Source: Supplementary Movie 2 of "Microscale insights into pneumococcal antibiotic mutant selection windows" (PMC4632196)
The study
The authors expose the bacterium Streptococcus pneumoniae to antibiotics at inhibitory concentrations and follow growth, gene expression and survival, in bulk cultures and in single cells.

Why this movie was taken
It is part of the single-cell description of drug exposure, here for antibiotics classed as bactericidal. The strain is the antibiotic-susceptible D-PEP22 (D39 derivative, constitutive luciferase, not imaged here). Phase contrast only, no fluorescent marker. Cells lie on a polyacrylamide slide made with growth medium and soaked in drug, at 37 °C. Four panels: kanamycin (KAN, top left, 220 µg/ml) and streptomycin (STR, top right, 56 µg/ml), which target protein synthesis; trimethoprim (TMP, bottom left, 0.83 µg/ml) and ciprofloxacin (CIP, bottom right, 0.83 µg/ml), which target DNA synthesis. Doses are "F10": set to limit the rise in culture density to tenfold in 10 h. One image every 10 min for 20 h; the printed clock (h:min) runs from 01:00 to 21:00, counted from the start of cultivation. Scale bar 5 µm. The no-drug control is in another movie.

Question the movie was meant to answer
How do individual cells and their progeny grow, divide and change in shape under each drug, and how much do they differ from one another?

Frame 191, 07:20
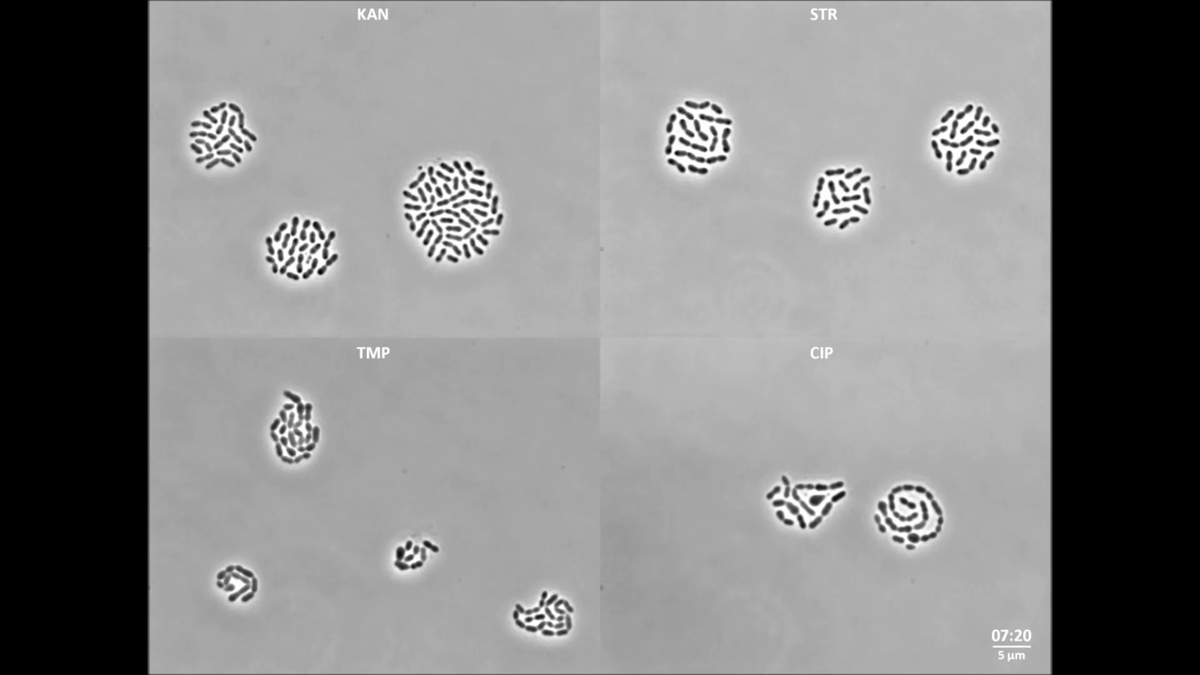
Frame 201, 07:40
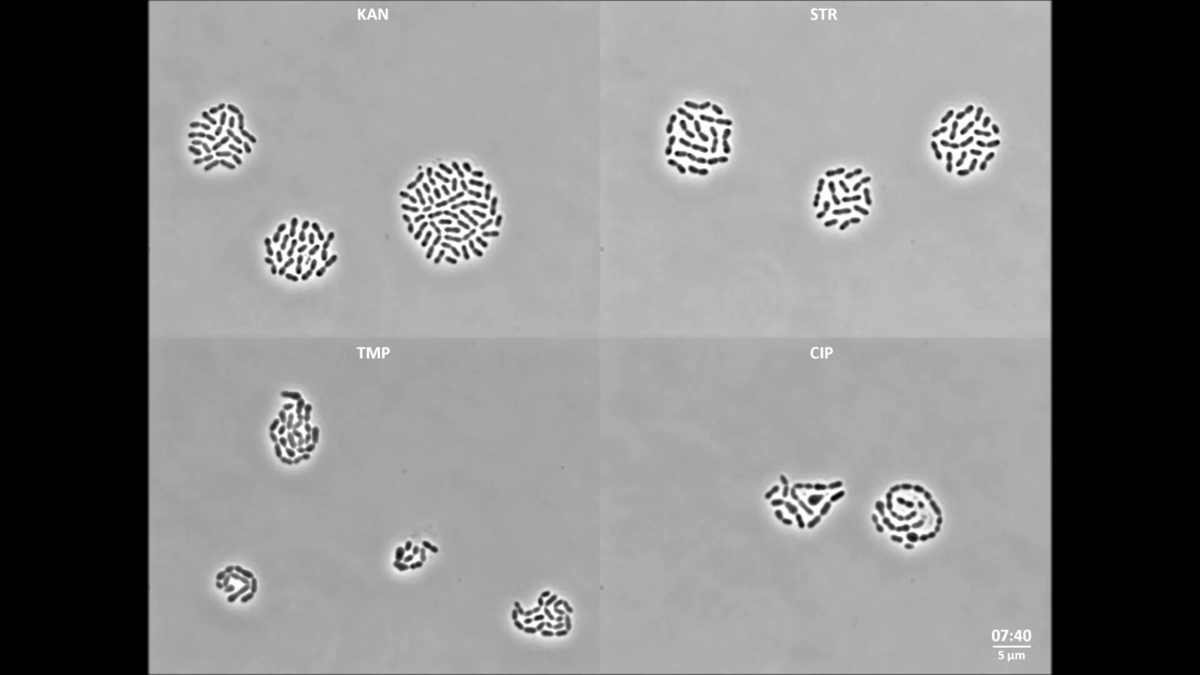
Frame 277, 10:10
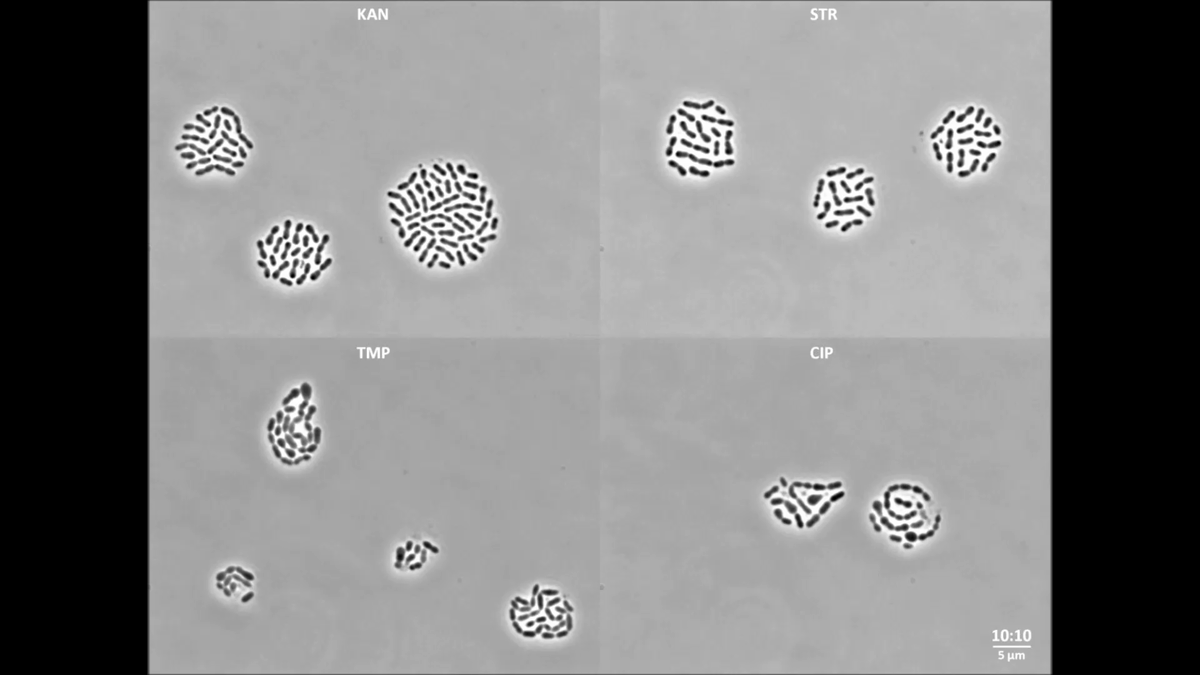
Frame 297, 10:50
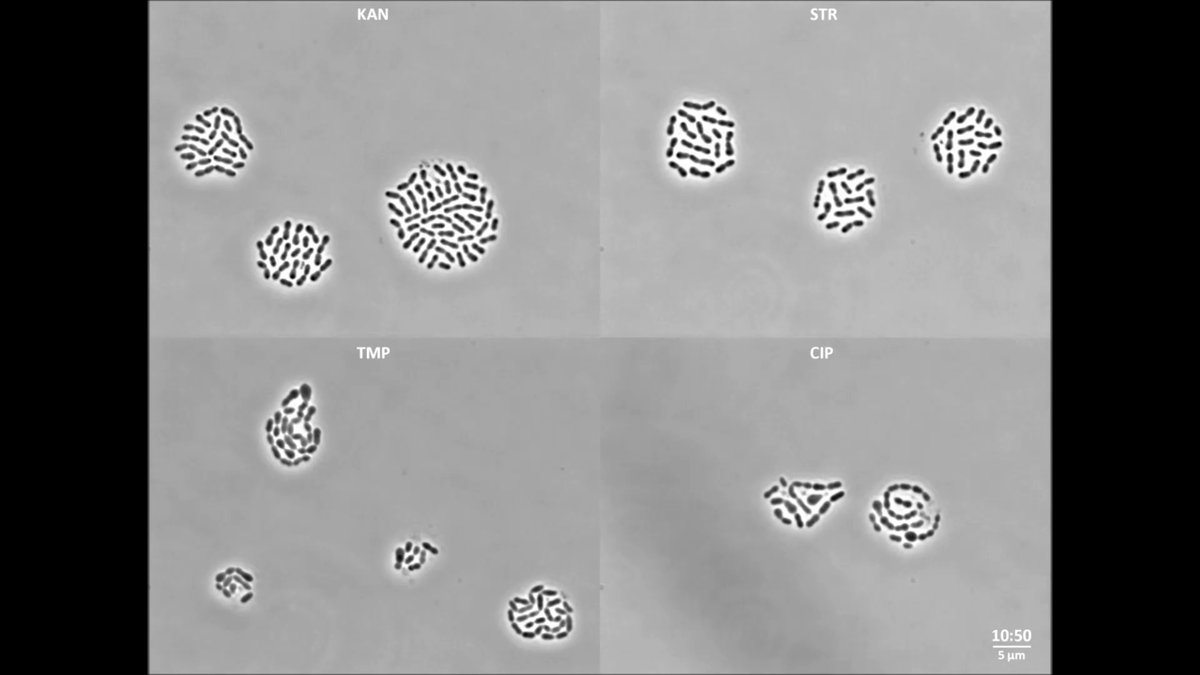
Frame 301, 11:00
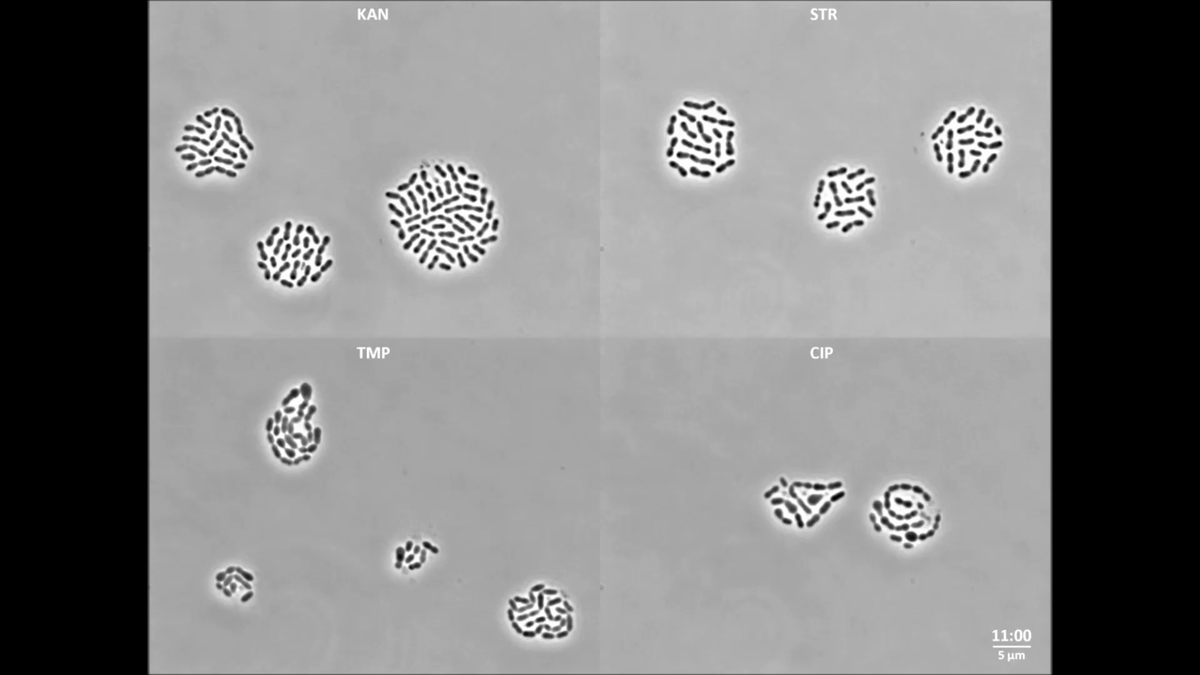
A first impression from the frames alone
Lysis seems to pass between adjacent coils of the spiral, not only along the chain of sisters. Seen: about two dark cells of the inner coil burst near 07:30-07:40. Between about 08:20 and 08:50, cells of the outer coil next to that sector are also lost, while other parts of both coils stay dark until the end. The two sites touch across coils but are separated along the chain by part of a turn. Simple sister-to-sister inheritance of damage therefore explains the pattern less well than a short-range factor would. Known: pneumococci carry autolysin LytA and competence-induced lysins that can attack neighbours, and fluoroquinolones can induce competence. Inference: a burst cell may have sensitised cells across the gap. The long delay and small number leave chance or mechanical release possible.

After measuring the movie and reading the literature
Two touching, distantly related bacteria burst in sequence
In one ciprofloxacin-treated pneumococcus microcolony, cells of an inner coil burst and about an hour later one nearby, distantly related cell of the outer coil dimmed and burst, but a single such pair is no more than chance could give and the other near cells outlived it.

Spread of lysis is not shown: the needed test over many colonies and mutants cannot be run here, and the chance test that can be run is negative. What is real is one pair of losses in one of two ciprofloxacin colonies.

A chain of pneumococci curls into a spiral and stops growing. Between 07:20 and 07:30 the end of the inner coil bursts: its lower bead goes from -108 to -20 against background, the tip is lost, and a middle fragment stays. The outer cell across the gap is unchanged to 08:10, drops in one step at 08:20 (-117 to -77) and is gone at 08:40, while its chain neighbours stay dark.

The first reader's kinship point holds for this pair. Followed by eye every 10 min, the two lost units come from opposite daughters of a cell that divided at about 01:40-02:00, and the sister of each survives.

That lysis 'passes' does not follow. The outer cell is 6th nearest of 30 beads, so a random next loss would be as near with P = 0.20 (0.14 without beads of the same chain). Of the other five, four were still dark at 20:30 and one went after about 11 h. The second ciprofloxacin colony, not in contact, lost a cell at 08:10-08:20, the interval in which the outer cell dimmed; its next loss was that cell's chain partner. An image shift fell in that interval, so a shared disturbance is possible. In Movie 3 one lost cell of an arrested colony was not followed by a neighbour; in Movie 4 dark filaments lay beside debris for hours, but all finally lysed and none was tracked.

Against my reading: all three loss events of the spiral share a sector (P = 0.034, chosen after looking), and grey material filled the gap as the outer cell dimmed, as a burst towards the gap would give. Its source is unknown. Both lost units were little pinched, but so was at least one of seven surviving pairs, so pinch is not used.

Competence fratricide is unlikely at pH 6.8. Freed LytA, which binds unlysed neighbours and lyses only receptive cells, remains possible. The paper shows the spiral in Fig. 2c without comment on lysis order.

Verdict: a true pair of losses between non-sisters; independent late lysis is likeliest (about 65%).

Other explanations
1. Mechanical release: the inner burst removed support and the outer cell later failed towards the gap. About 12%. For: grey matter in the gap as the outer cell dims. Against: 50 min with no change first; source of the grey matter not identified.
2. Short-range lytic factor such as freed LytA. About 10%. For: LytA binds unlysed neighbours (review); the lost pair are not close kin. Against: 4 of 5 equally near beads survive; 0 of 1 in the other CIP colony; 0 of 1 loss in the Movie 3 arrested colony. Movie 4 (ampicillin 0.015) shows dark filaments beside debris from 03:00 to 09:00, but all were gone by 09:40 and none was tracked singly, so it does not decide.
3. Competence fratricide. About 2%. Against: medium pH 6.8, where the authors state competence does not develop; not measured in the film.
4. Inherited damage. About 6%. Against: opposite daughters of a cell at 01:40-02:00 and surviving sisters of both. Earlier shared damage not excluded.
5. Local drug, gel or stage disturbance. About 5%. For: two colonies lose or dim a cell in the interval of the image shift. Against: neighbours keep their contrast.

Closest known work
Nearest opened: PMC12029793 (LytA review): in the lytic phase LytA binds neighbouring non-lysed cells at mid-cell; competent cells lyse siblings through CbpD with LytA and LytC; sitafloxacin triggers LytA autolysis. Same: a released enzyme reaching neighbours, and quinolone-linked lysis. Different: no time-lapse of lysis order against kinship under ciprofloxacin in the passages read. Left as new: only one pair of near, non-sister losses with its timing.
PMC6456293 (opened): added LytA lyses stationary or TacL-lacking cells, not exponential TacL-positive ones. Different: bulk, no fluoroquinolone in the passages read.
PMC8394987 (opened): replication stress and competence; says nothing on lysis order in the passages read.
Not opened, abstracts only: PMC4348357 and PMC8372035, PMC9910801.

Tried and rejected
Automatic loss detection gave tracking errors and found no beads in KAN1, STR3, TMP2 and TMP3, where the crops were off target, so no cross-panel statistic is given. Watershed missed the inner coil; bead positions come from intensity minima, copied by hand. Movie 3 gap trace was spoiled by drift and did not show the loss; that loss rests on images. Pinch depth as a cause was dropped. The scale bar was not found by thresholding, so distances are in pixels. First view was mis-cropped.

